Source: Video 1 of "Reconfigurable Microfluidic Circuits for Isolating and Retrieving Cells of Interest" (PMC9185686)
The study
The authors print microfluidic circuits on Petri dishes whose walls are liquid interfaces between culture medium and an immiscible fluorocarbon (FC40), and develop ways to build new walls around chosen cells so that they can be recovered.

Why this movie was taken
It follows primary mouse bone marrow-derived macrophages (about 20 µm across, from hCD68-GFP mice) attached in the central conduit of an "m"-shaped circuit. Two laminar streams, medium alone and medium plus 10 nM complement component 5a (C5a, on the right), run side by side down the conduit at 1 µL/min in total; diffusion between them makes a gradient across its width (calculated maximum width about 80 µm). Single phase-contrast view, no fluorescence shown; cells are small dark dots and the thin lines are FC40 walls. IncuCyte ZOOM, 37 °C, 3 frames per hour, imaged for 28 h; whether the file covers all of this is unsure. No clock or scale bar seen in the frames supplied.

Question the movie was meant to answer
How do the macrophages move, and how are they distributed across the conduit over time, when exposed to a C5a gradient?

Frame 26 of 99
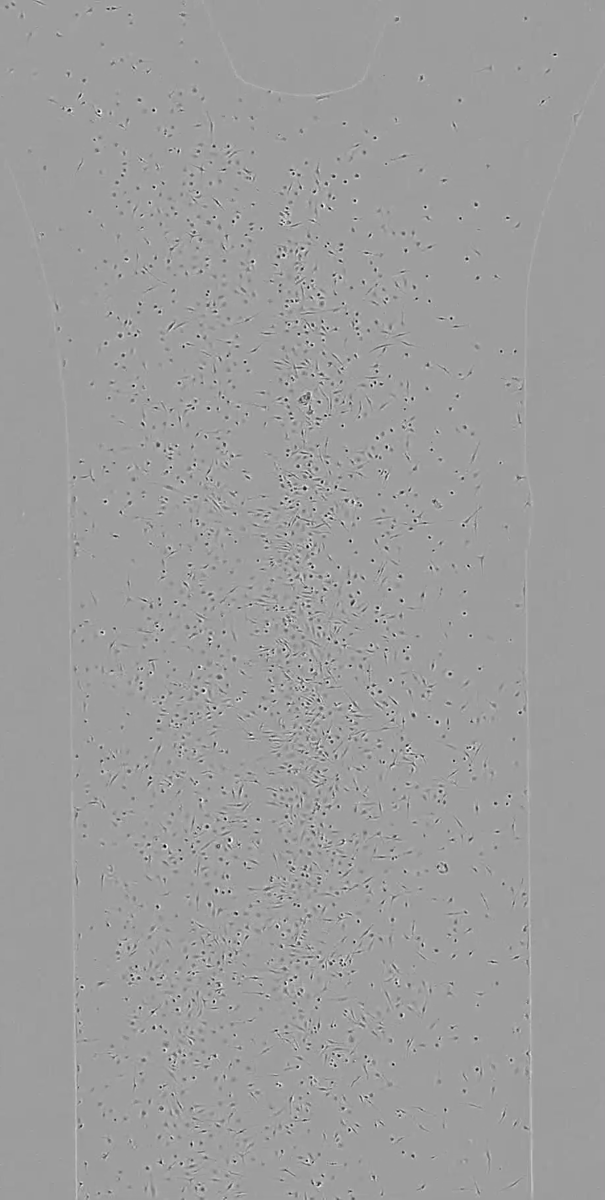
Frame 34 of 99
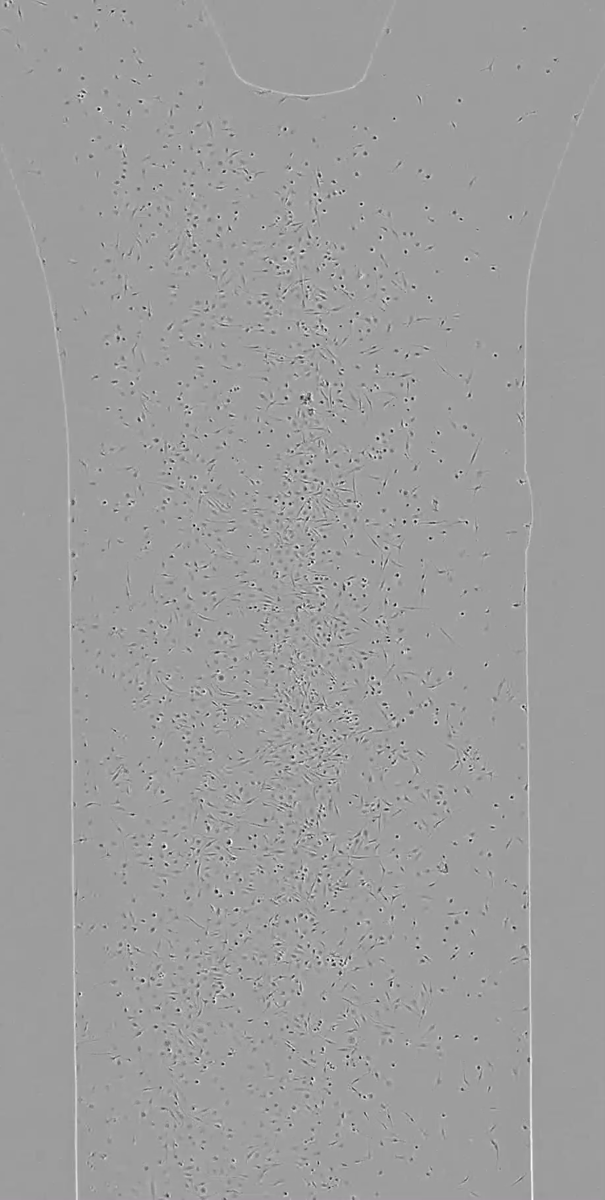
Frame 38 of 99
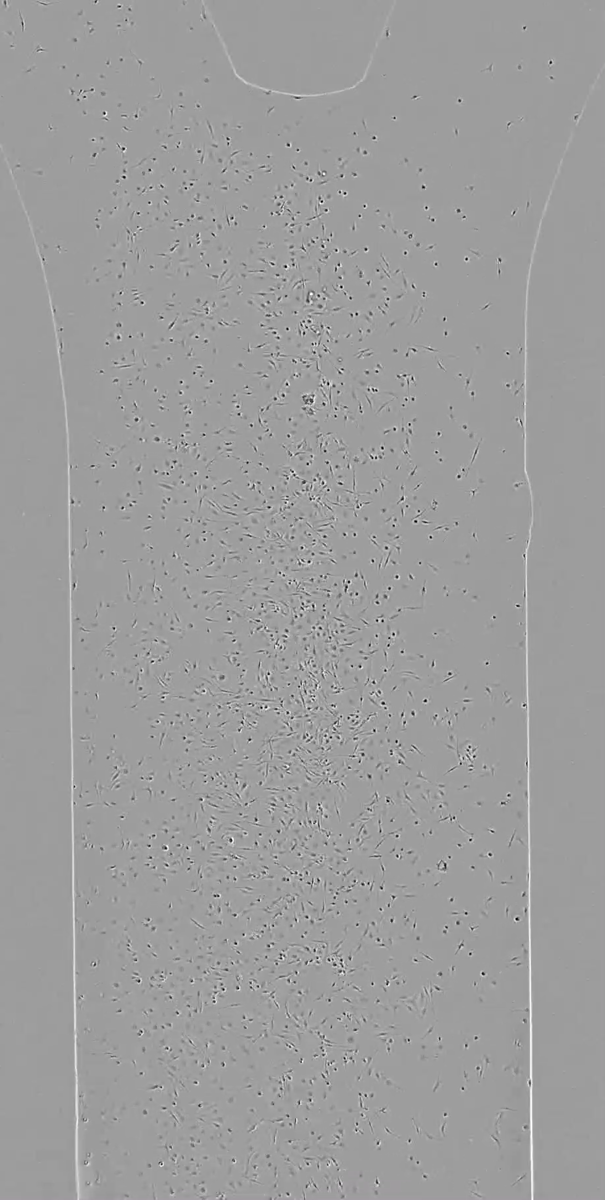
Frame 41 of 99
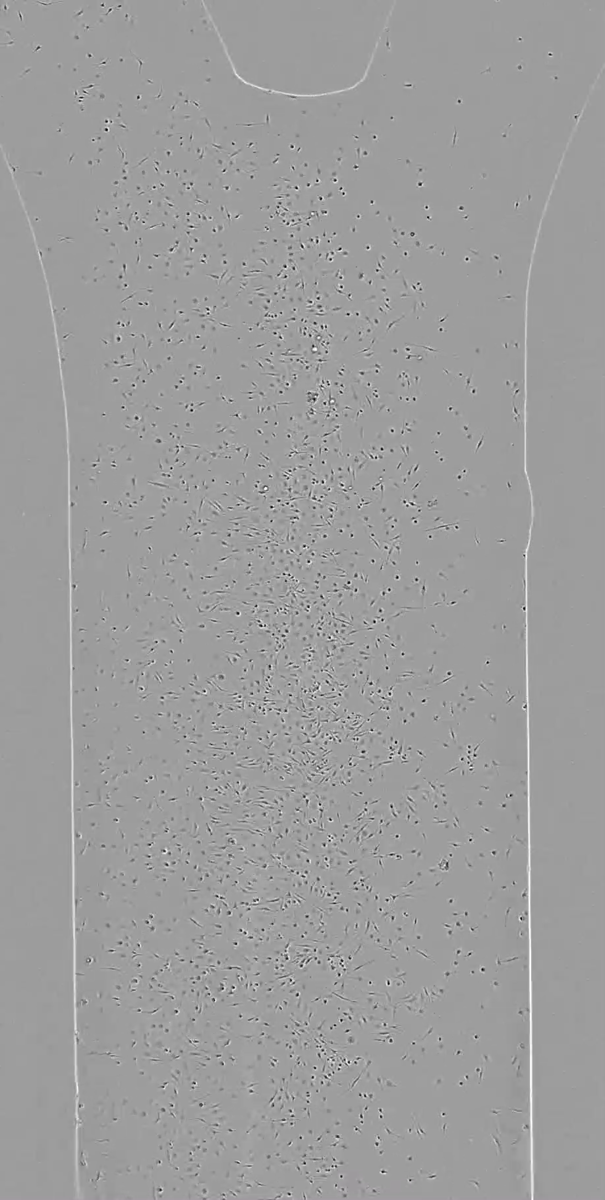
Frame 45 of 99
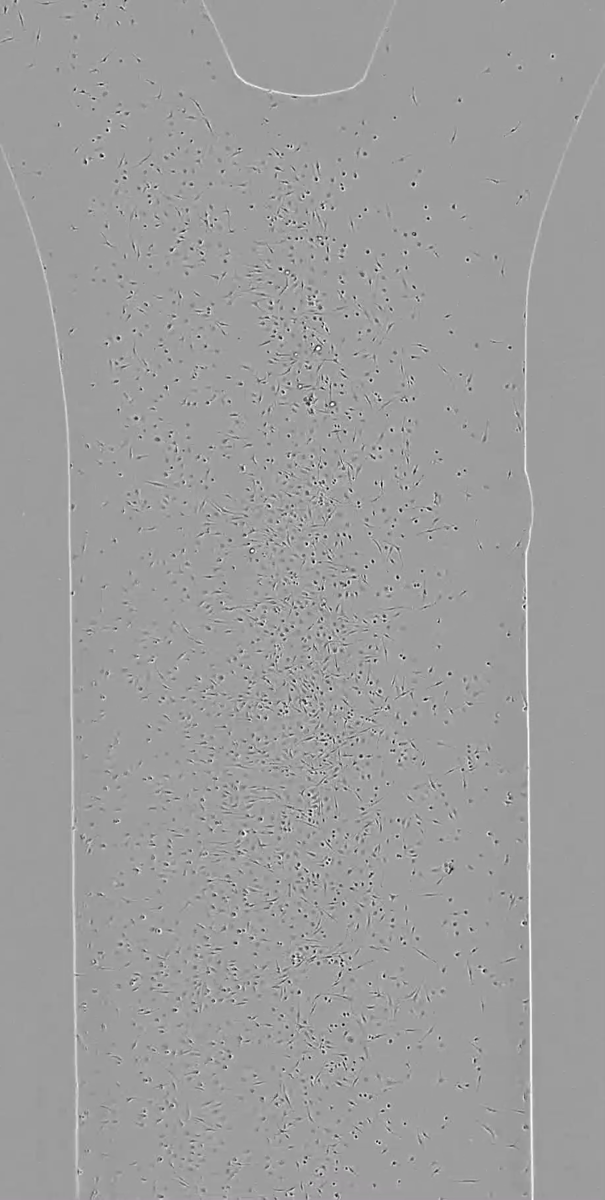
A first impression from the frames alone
The zone of C5a-directed crawling widens into the medium stream, then draws back to the band's edge, upstream first. Seen: a thin strip beside the midline is empty near frame 26. It refills from the medium side by about frames 34-45, and cells far outside the calculated gradient drift toward C5a through about frame 54. The strip then reopens in the upper conduit by frame 59 and lower down by frames 63-74. A steady gradient about four cells wide would empty the strip once and leave it empty. Inference: the C5a slope moved or widened, then returned. A change in the balance of the two flows is the simplest cause. Cell-to-cell relay, or loss of C5a to the cells, are less likely additions. If so, the macrophages act as a living record of where the interface was.

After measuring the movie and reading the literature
Macrophage attraction zone wanders, then returns, mid-experiment
For about a third of this one movie, the narrow strip in which macrophages crawl toward the attractant C5a sits roughly 0.2 mm further into the plain-medium side and then moves back, probably because the liquid flow that makes the gradient changed for some hours, although flow was not measured.

What could not be tested: flow and C5a were not recorded, and no other macrophage movie is supplied. The event is one case in one circuit, and its cause is inference.

The event itself is well supported. At most times the macrophages drift toward C5a in one narrow strip, with little drift a few cell widths away. This strip does not stay put. In the middle conduit it moves left from frames 22-28, lies some 200-300 um further into the medium at frames 38-52, and is back by 62-68. In a patch at least 160 um from the early strip, 174 followed cells moved right and 49 left, of 485, in frames 22-54; before that it was 38 and 42 of 308, and afterwards 31 and 49 of 405. Most cells there did not move far at all, so this is a bias in part of the population. Six of nine bands down the conduit show the change; the two nearest the junction and one near the bottom do not. The cell-poor strip fills and reopens accordingly.

The first reading needs correcting in places. At frame 26 the strip was empty only near the junction, where it hardly refilled. The middle conduit shifted first and the top last. The drift zone came back almost everywhere at once; it is the gap that reopened upstream first, presumably because less had to be cleared there. The late position is about 100 um from the earliest one, so the return is not exact.

A changed flow is my best explanation, at about 70%. Input and withdrawal used separate pumps, wall height follows pressure, and the authors themselves moved a gradient in the bacterial circuit by changing one arm's flow. The conduit walls also brighten over roughly the same interval. But the crawling zone shifts before the walls brighten, stays out while they dim, and does not follow their second brightening, so this clue is weak. A lateral shift and diffusive widening both fit; pure proportional widening does not. The shared input pump argues somewhat against simple arm imbalance. Macrophages do take up C5a, but that cannot alone push the zone outward. Relay is less likely but not excluded.

The paper pools tracks over time, calls the gradient stable, and does not report this. That such gradients move with flow is published for dye (PMC11189932). What is left is a modest, probably technical finding: these pooled tracks would mix at least two gradient positions if they span the run.

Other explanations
1. Unequal arm flow moving the interface (within the flow family), about 30%. For: displacement exceeds broadening; saturating profile fits; precedent in a check. Against: both inputs on one pump; the top responds hours after the middle although fluid transit is about a minute or less.
2. Lower speed or taller conduit with broader diffusion (within the flow family), about 40%. For: shift grows downstream, separate withdrawal pump. Against: threefold offset needs a several-fold fall in speed; proportional widening was rejected.
3. C5a uptake by macrophages (known, PMC13061319) as sole cause, about 10%; more likely a modifier. For: could keep the zone narrow. Against: uptake moves the front toward C5a, not out into medium.
4. Cell-to-cell relay, about 10%. For: distant response, downstream bias, no flow record. Against: band count rises (485 at frame 56, 550 at 68, partly a detection jump at 61) when the distant response has ended.
5. Imaging, compression or focus artefact, about 3%. For: jumps at frames 30, 60, 90; left-side cells faint at 40-56 and counts fall 428 to 312 then rise to 367. Against: faintness cannot give a rightward bias; walls fixed to 1-3 px.
6. Random spreading, <2%: the movement is directional.
The rest (about 5%): unlisted, for example change in source C5a.

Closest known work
Nearest: PMC11189932 (opened). Same group, same kind of conduit: contact line moves with flow ratio, height with flow rate, gradient spreads as the square root of Dx/u. Differs: fluorescein at set flows, no cells. New here: only that macrophages show such an excursion, unplanned, over hours.
PMC9185686 (source, opened): same movie, time-pooled bias; deliberate gradient shift for bacteria only.
PMC13061319 (opened in part): BMDMs deplete C5a and sharpen imposed gradients; different chamber, no out-and-back front in the parts read.
PMC8599700 (opened in part): fluid-wall height follows pressure; no chemotaxis.
Not opened: "Assaying macrophage chemotaxis using fluid-walled microfluidics" (Adv. Mater. Technol. 2022, ref. 17 of PMC11189932), not found in the open collection; it may report similar behaviour. PMC7617951: search opening only.

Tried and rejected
Stage drift and wall motion: 1-3 px only. Repeated frames: none identical; jumps every 30 frames are probably encoder keyframes. Static zone and uniform shift: worse (the uniform-shift offsets in checks were degenerate, so only fit errors from those are used). Wall brightness as a flow gauge: fails in onset order and after frame 64. C5a-side mirror strip as negative control: quiet in most windows, not all. Three of nine bands do not show the shift by permutation. Bacterial movie: different circuit and cells, not counted as a repeat.

